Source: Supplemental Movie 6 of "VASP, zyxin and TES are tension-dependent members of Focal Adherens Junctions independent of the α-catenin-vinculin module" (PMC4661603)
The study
The authors examine the actin regulators VASP, zyxin and TES at cadherin-based cell-cell junctions, including Focal Adherens Junctions (FAJs: punctate junctions attached to radially oriented F-actin bundles), and test how their localization relates to mechanical tension and to the α-catenin/vinculin module.

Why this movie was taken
It is one of a set in which the Rock inhibitor Y-27632 (10 μM) is used to release actomyosin tension while one protein is followed live. Human umbilical vein endothelial cells (HUVECs) lentivirally express TES-eGFP and α-catenin-mCherry, the latter as a cell-cell junction marker. According to the text, cells were pre-treated with thrombin for 5 min to maximize FAJ formation. Left panel: α-catenin (grey); middle: TES (grey); right: merge, apparently α-catenin red and TES green. Live wide-field imaging, 60× objective, 37 °C. The printed clock runs from -4 to 56 min, about 30 s per frame; Y-27632 is added at 00:00. No scale is given.

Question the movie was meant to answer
Does the distribution of TES at cell-cell junctions, relative to α-catenin, change after Y-27632 addition, and if so when and where?

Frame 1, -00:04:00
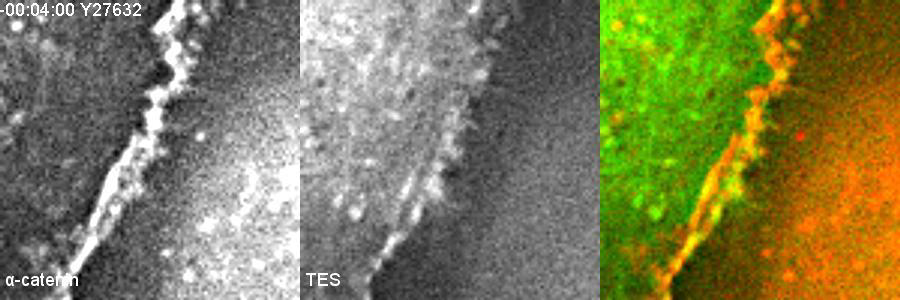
Two endothelial cells hold each other along one shared border, where VE-cadherin clusters bind across the gap and α-catenin links them to actin in each cell. Thrombin drives Rho and Rock, so myosin pulls on radial actin bundles that end at this border and remodels it into FAJs. α-Catenin under load is known to unfold and recruit vinculin. TES, a LIM-domain protein related to zyxin in its LIM region, associates with actin-adhesion sites; whether it needs this tension to stay is the question. Y-27632 will block Rock and let myosin relax.

Four minutes before the drug, the junction looks loaded: α-catenin forms a jagged, clustered line rather than a smooth one, with short teeth pointing into the neighbouring cell, consistent with FAJs, although actin is not labelled. Toward one end the junction splits into two strands, probably overlapping membranes or a partly remodelled contact. TES already sits on the junction, but unevenly: it is strong on the serrated outer strand and its teeth, and weaker where α-catenin is densest farther up, so it does not simply copy α-catenin. One cell has much more diffuse TES-eGFP than its neighbour, so the junctional TES probably comes mostly from that cell.

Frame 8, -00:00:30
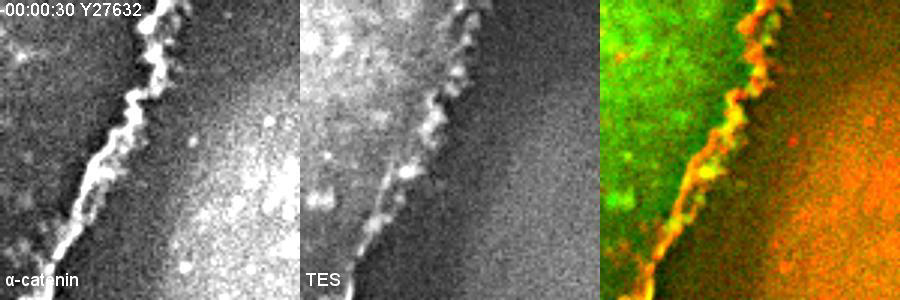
The junction is still under load and remodelling before any drug, so this interval is the baseline. The whole border shifts toward the TES-rich cell, moving farther than puncta in the neighbour, so drift alone does not easily explain it. An imbalance in contractile pull between the two cells probably does.

Where the junction was split, the loose outer α-catenin strand gathers within about a minute into an oblique spur. By -2:00 the spur joins the inner strand as a thick bar, still pointing into the neighbour. This could be cadherin complexes clustering at the end of an actin bundle, or membrane folding as the two strands close up.

TES condenses into a bright spot at this spur, and separate TES clusters now also stand out farther up, where it was weak before. TES therefore seems to follow remodelling, probably loaded, sites rather than α-catenin amount. The fainter diffuse TES beside the border sharpens this contrast, though a focus change could contribute.

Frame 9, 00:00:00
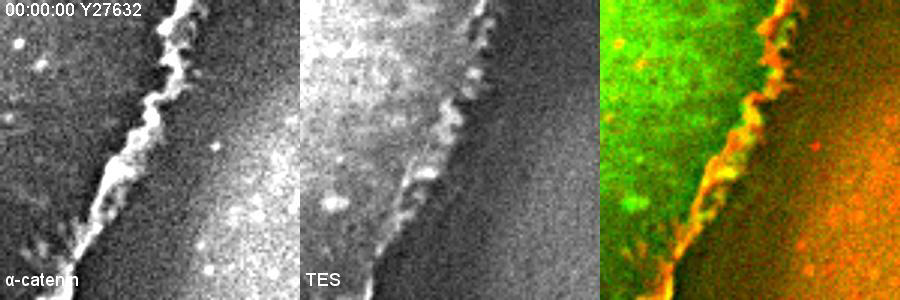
The junction enters Rock inhibition essentially in its loaded baseline state, and no drug response can be read yet. Everything jumps the same way, so most of the shift is the dish moving, probably as Y-27632 went in. The jump is unequal, however: the neighbour's α-catenin puncta move farthest, the border less, and a TES patch inside the TES-rich cell least. The two cell interiors therefore move apart, as they did through the baseline but in a larger step. A continued pull between the cells, or a slightly longer pause between frames, could explain this; it is too early and too mixed with the dish shift to be called recoil.

The junction keeps its serrated α-catenin teeth and the two-stranded stretch below the spur. The spur itself looks slightly shorter and broader as it blends into the inner strand, which could continue the earlier merging, but a small focus change would look the same. TES still sits at the spur and in the clusters farther up, a little less crisply against the brighter diffuse pool. TES is therefore still junctional when the drug arrives. The inhibitor must still enter the cells, and myosin light chain must lose phosphate, before tension falls, so any later loss of TES can be measured from here.

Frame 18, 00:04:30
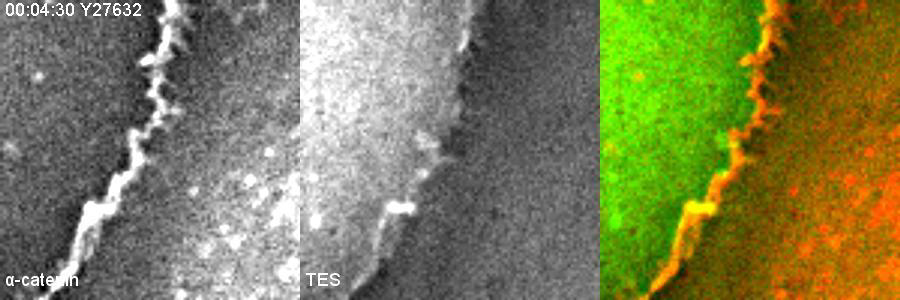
TES begins leaving the junction within a few minutes of Rock inhibition, as expected if myosin tension holds it there. Its clusters along the upper border persist through about 2:00, fade by 3:00 and are mostly gone by 4:00, except for a streak at the topmost visible stretch; the middle cluster weakens more slowly. The fine TES spots inside the TES-rich cell, probably cell-substrate adhesions, where TES is also found (PMC5436826), fade over the same minutes although one larger patch remains, so the release is not confined to the junction. Diffuse TES in that cell rises by about a fifth, as release into the cytosol would predict; α-catenin there rises nearly as much, so thickening or focus contributes. Bleaching is an unlikely cause of the loss.

α-Catenin stays as a continuous line where TES is lost, so the cadherin contact outlasts its TES. The broad α-catenin band narrows, probably as membrane overlap decreases, but the line remains jagged, with a tooth still reaching into the neighbour. Junction shape therefore lags behind TES loss.

Release is uneven along the border: TES still fills the spur, perhaps because that site keeps residual load or dense actin. The spur is again a distinct bar, so its blending at 0:00 was probably focus. The border's shift is largely shared with nearby puncta, so it does not demonstrate recoil.

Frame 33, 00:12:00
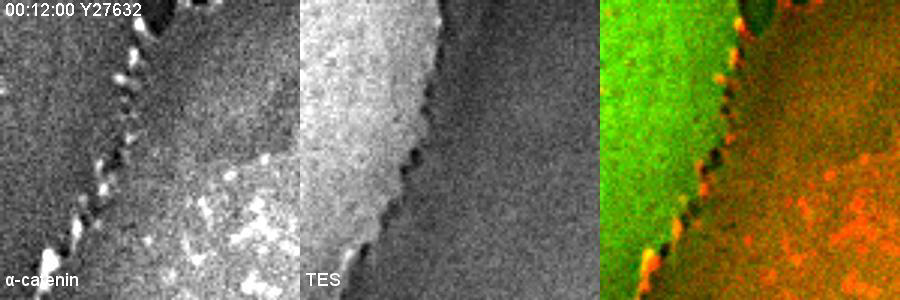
The junction now loses TES from the spur and breaks into separate adhesions as Rock inhibition continues. TES on the spur's bar is still bright at 6:00, dims at 7:00 and is nearly gone by 9:30. Loss is not complete, however: the strand running down from the spur's base keeps a clear TES patch, well above the nearby cytoplasm at 12:00, and a smaller TES spot remains on the topmost contact. Both sit on the densest surviving α-catenin, so TES lasts longest where contact does, perhaps because load or actin persists there.

α-Catenin thins and splits from about 7:00, becomes a row of puncta by 9:30, and the long tooth into the neighbour shrinks to a dot by 11:00. This fits relaxing radial actin bundles, although actin is unlabelled.

The first opening appears at the upper end at about 6:00, between this junction and a second α-catenin-lined contact at the edge of view, possibly a corner with a third cell. It widens, and from about 9:30 small gaps dark in both channels open between the puncta farther down, so the cells are probably separating between surviving contacts. Residual thrombin-induced retraction or weakened cortical actin could explain this. Cadherin contact thus outlasts TES at most sites as discrete, TES-poor puncta.

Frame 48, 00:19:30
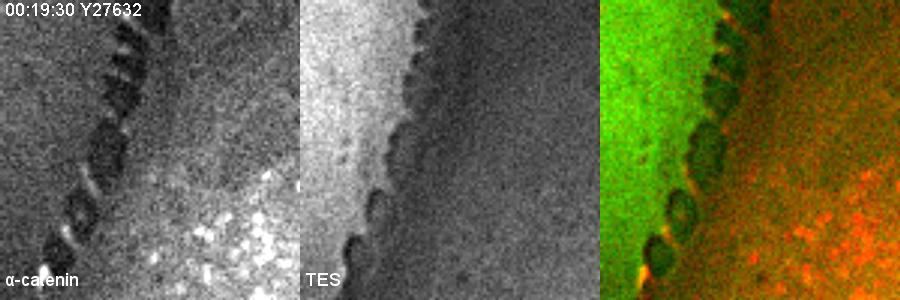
The junction opens further while staying pinned at a few adhesions, and TES does not return to the sites it left. The small gaps round up and enlarge, fastest from about 13:00 to 17:00 and more slowly afterwards. In the middle, adjacent gaps fuse by about 15:00 as the contact between them gives way, and another pair joins higher up by 17:00. At the largest gap, the TES-rich cell's edge retreats more than its neighbour's.

The surviving α-catenin puncta dim and, lower down, become thin strands crossing between gaps, probably membrane bridges held by remaining cadherin. Membrane tension between these anchors could round the openings without strong myosin pull. TES fills the pointed cytoplasm at the strands' bases without clustering, and its spot on the topmost contact sinks to the cytoplasmic level by about 18:00. The lower-end patch is the exception: it shrinks together with its α-catenin cluster but still stands above nearby cytoplasm at 19:30, so TES loss here follows the shrinking contact rather than preceding it.

From about 16:00, the gap interiors look less dark than their rims, and one holds a faint α-catenin spot. A thin lamella may be spreading in, though wide-field blur could contribute, so complete separation is less certain than I suggested.

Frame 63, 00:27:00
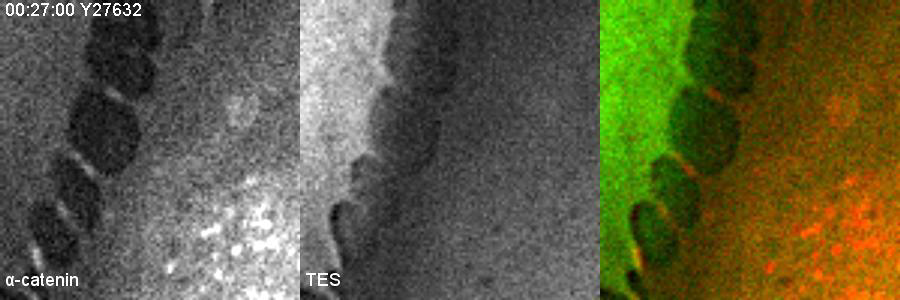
The two cells keep pulling apart between shrinking points of contact, and TES does not gather there. The large middle gap widens steadily, most clearly after 23:00, as both cell edges withdraw, while the upper gaps coalesce into fewer, larger ones as the α-catenin contacts between them give way; a further opening appears at the lower end from about 24:00. With Rock blocked, residual tension in membrane and cortex may be enough to open these gaps around the remaining anchors, though relaxed edges folding or thinning could contribute.

The surviving contacts become thin, oblique α-catenin strands linking the cells, probably stretched membrane bridges still held by cadherin. The lower-end TES patch loses its distinct spot by about 24:00 as its α-catenin cluster draws out into such a strand. TES-containing cytoplasm reaches only into the strand bases on the TES-rich side. If the strands are being stretched, that passive pull does not restore visible TES clusters, although little α-catenin remains to recruit them.

The faint α-catenin spot inside one gap disappears by about 23:00, and the interiors become dark in that channel. The TES-rich cell has little α-catenin-mCherry, however, and a dim TES band still lies inside the gaps along its edge, brighter than the gap beyond. It could be a very thin lamella from that cell or its out-of-focus light, so real separation is likely only in the part of each gap nearer the neighbour.

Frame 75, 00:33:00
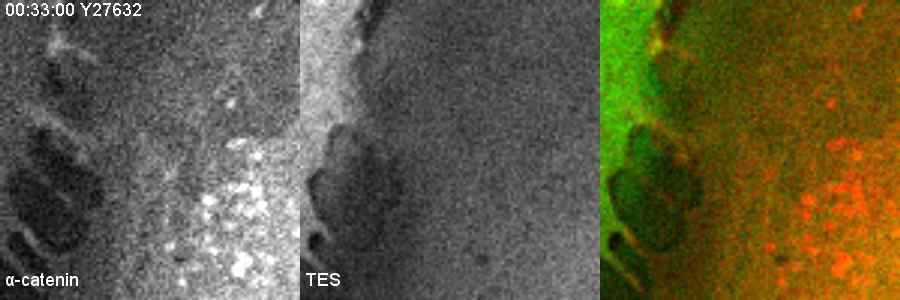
The neighbouring, TES-poor cell now reverses the separation by spreading across the gaps, starting at the upper end. The upper openings have fused into one wide gap by 29:00, when a soft α-catenin-rich patch is already swelling at that cell's edge, probably a ruffle. It enlarges over this gap by 30:00 to 30:30, and by 31:00 a bright margin runs down beside the large middle gap. By 32:00 the middle gap is a narrow slit, and by 33:00 it is mostly covered, while the lower gaps stay open. Such fast, one-sided advance suggests Rac- and Arp2/3-driven protrusion, which needs little Rock activity and is often favoured when Rock is blocked; fading thrombin signalling may help.

The α-catenin strands at the closing gap broaden and become diffuse, perhaps as new cadherin contacts or overlapping membranes form around them. At the uppermost strand's base, a small TES spot coincides with α-catenin at 33:00. It is only slightly brighter than the cytoplasm beside it, and overlapping cytoplasm could produce it, so it is not yet clear recruitment; TES otherwise remains diffuse.

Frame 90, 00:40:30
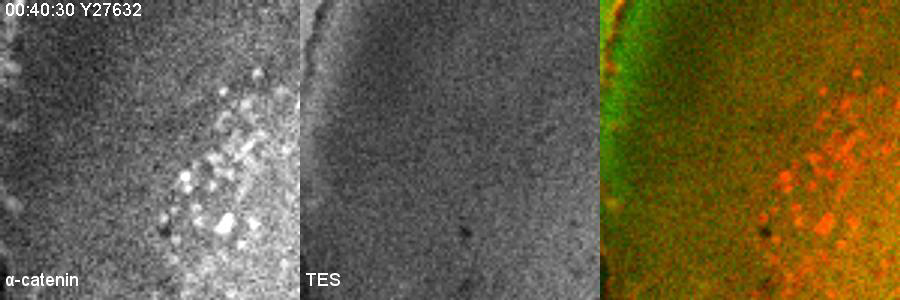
The cells finish closing the gaps, from the upper end downward, but the lower contact first gives way further. The α-catenin strand between two lower gaps thins and disappears by 34:30, joining them into one wide opening. α-Catenin then concentrates on this opening's neighbour-side rim, to about twice the nearby cytoplasm, and a soft α-catenin-rich patch spreads over it from about 36:00 to 37:30. The gaps below fill from about 38:00, leaving only a dark corner at the edge of the field. The border also moves toward the TES-rich cell, farther than the neighbour's puncta, consistent with protrusion displacing it.

I called this one-sided, but beyond a narrow dark cleft, a TES-bright, α-catenin-poor band now lies along the neighbour. Blur alone would not easily leave a dark cleft between them, so this is probably a thin lamella from the TES-rich cell overlapping it.

α-Catenin strands collapse into irregular clusters along the visible border, suggesting renewed cadherin contact. TES brightens briefly on the advancing rim at 34:30 to 35:00, but α-catenin rises there at least as much, so a thicker ruffle explains it without selective recruitment. The spot at 33:00 does not grow into a lasting cluster row, so contact can probably re-form without obvious TES recruitment. Much of the lower border has left view and cannot be judged.

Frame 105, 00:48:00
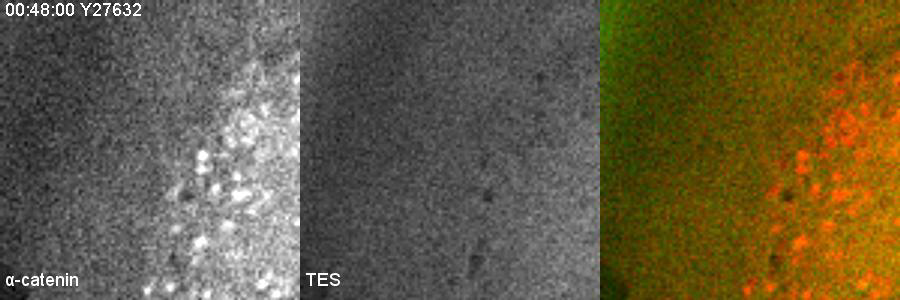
The neighbouring, TES-poor cell probably keeps spreading against the TES-rich cell, carrying the junction out of view. The last α-catenin clusters and the dark cleft slip past the field edge between 42:00 and 43:00, and the TES-bright band recedes to a faint corner glow by 48:00. The neighbour's inner puncta drift slightly the opposite way, so a uniform stage shift cannot explain it. Its cytoplasm dims in both channels toward the departed border, consistent with a thin, flattened margin.

What remains is the neighbour's interior. Its α-catenin-mCherry puncta jostle, regroup and lack TES, so they are probably vesicles, perhaps lysosomes where acid-resistant mCherry persists, rather than adhesions. Small spots dark in both channels are probably vacuoles excluding cytosol. Because these organelles move themselves, my earlier use of puncta as drift markers was only approximate.

TES stays diffuse here, but with no junction visible after 43:00, its later junctional recruitment cannot be judged.

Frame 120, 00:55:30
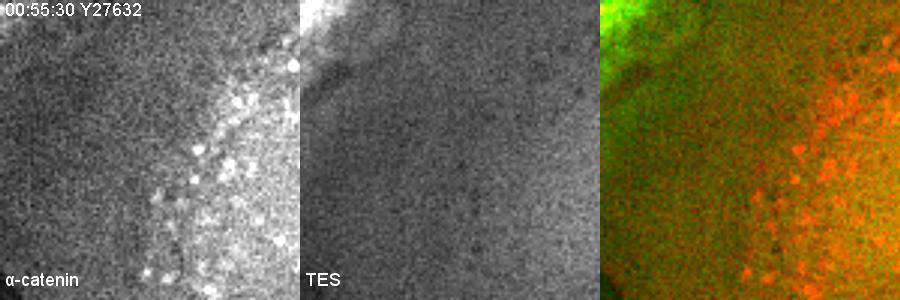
The TES-rich cell now pushes back toward its neighbour, so the border's retreat out of view was not one-way. Its TES-bright margin is barely visible at 52:00, enters behind a dark cleft by 53:00, and is a bright, uneven lobe by 55:30. The neighbour's vesicles jostle without a matching overall shift, so the cell edge itself is moving. This is probably a lamella or ruffle, since protrusion can continue without Rock activity.

The advancing margin also brings a weaker rise in α-catenin, which suggests thicker cytoplasm rather than selective TES recruitment. The cleft could be a narrow gap or the neighbour's very thin edge. No α-catenin line or TES cluster row can be made out there, so a re-formed junction is not shown.

The neighbour's vacuole-like spots become indistinct, by shrinking or leaving focus. The clearest evidence therefore remains the early TES loss, complete at most sites by 9:30 although a lower-end patch lasted past 19:30, with no convincing return to visible junctions afterwards.

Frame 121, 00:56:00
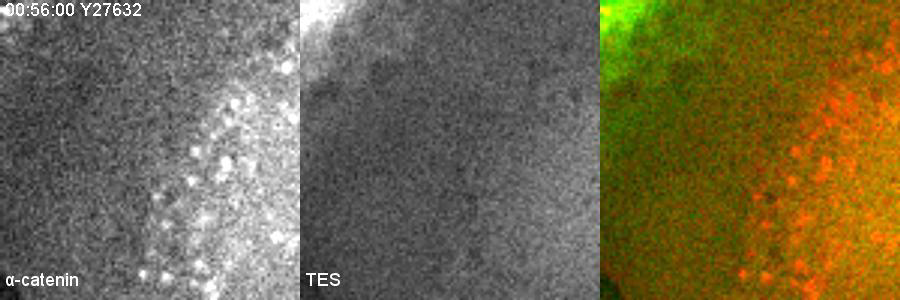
The TES-rich cell's margin continues its advance in this last half minute. Its bright lobe reaches a little farther toward the neighbour, while the neighbour's vesicles shift slightly the opposite way, so stage drift does not explain the gain. The dark cleft ahead of the lobe breaks into two fainter patches, one displaced farther forward. A rigid gap between cells would be less likely to change this fast, so it is probably a thin, mobile part of a cell edge or a space being covered by a ruffle; the weak contrast cannot decide.

TES remains diffuse in the lobe, and α-catenin forms no line there, so the movie ends without showing a re-formed junction. It therefore supports TES needing Rock-dependent contractility to stay at junctions, since TES left while α-catenin still marked contact. It cannot separate lost tension from the actin disassembly that probably accompanied it, and the later junction lies outside the field.

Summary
Endothelial cells hold each other through cadherin and α-catenin, while myosin pulls on actin ending at the junction. From -4:00 to 0:00 the border is serrated, as expected of loaded FAJs, and TES concentrates on teeth, a spur and scattered clusters rather than copying α-catenin. After Rock inhibition, TES leaves the upper clusters by about 4:00, while fine TES spots inside the TES-rich cell fade too, and leaves the spur's bar between 7:00 and 9:30. A topmost spot lasts to about 18:00 and a lower-end patch past 20:00, both on surviving α-catenin. Elsewhere α-catenin outlasts TES, first as a jagged line, then as puncta by 9:30. An opening appears at the upper end at about 6:00, small gaps follow from about 9:30, and they enlarge until about 29:00, leaving thin α-catenin strands, probably stretched membrane bridges. A TES haze beside the TES-rich cell's edge, from blur or a thin lamella, leaves full separation probable, not proven. From about 29:00 the TES-poor neighbour spreads across the gaps. Two lower gaps still fuse at about 34:30, but most visible ones are covered by 40:30. The border leaves view by 43:00. From 52:00 the TES-rich cell's margin re-enters, without a visible α-catenin line or TES clusters.

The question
Yes. TES leaves most of the junction before α-catenin does, site by site: upper clusters between 2:00 and 4:00, a middle cluster more slowly, and the spur's bar by 9:30. The frames at -4:00 and 4:30, with those from 6:00 to 9:30, show this best; at 4:30 α-catenin is continuous where TES is mostly gone, while the spur still holds TES. The lower-end patch is an exception and fades with its α-catenin. No convincing TES clusters return at visible contacts.

The paper's thrombin-only TES movie is a useful comparison: there TES builds up over the first 10 to 20 min and still marks strands beside open gaps at about 25 min. Time after thrombin and gap opening therefore do not by themselves explain the early loss here. The answer is clear for early loss but partial overall: one border, no matched vehicle control, no tension measurement, no separation of tension from actin loss, and no junction in view after 43:00.

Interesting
1. The spur, and then the lower-end patch, keep TES much longer than other sites. They may retain load or dense actin, or may simply have started with more TES. Confidence is high for the delay, low for the cause. Imaging LifeAct with TES, plus laser ablation and FRAP at each site, could test this.

2. Gaps open although Rock is blocked, rounding between anchored strands. Membrane and cortical tension, or residual thrombin effects, may open them. Thrombin alone also opens gaps in the companion TES movie, and no comparable new row of gaps opens in the companion Y-27632 movies of VASP, zyxin and vinculin, which favours residual thrombin or this border's state over Rock inhibition alone. Confidence is moderate. Y-27632 without thrombin, a membrane dye and a marker of the space between cells would separate real gaps from thinned overlap.

3. The neighbour covers the gaps within minutes from about 29:00, and α-catenin clusters form without obvious TES. Rac-driven protrusion could restore contact without TES recruitment, and recovery from thrombin may contribute, since gaps also narrow late in the thrombin-only movie. Confidence is moderate for protrusion, low for junction re-formation. A Rac or Arp2/3 inhibitor, VE-cadherin imaging and drug washout while tracking the border would test both closure and TES return.

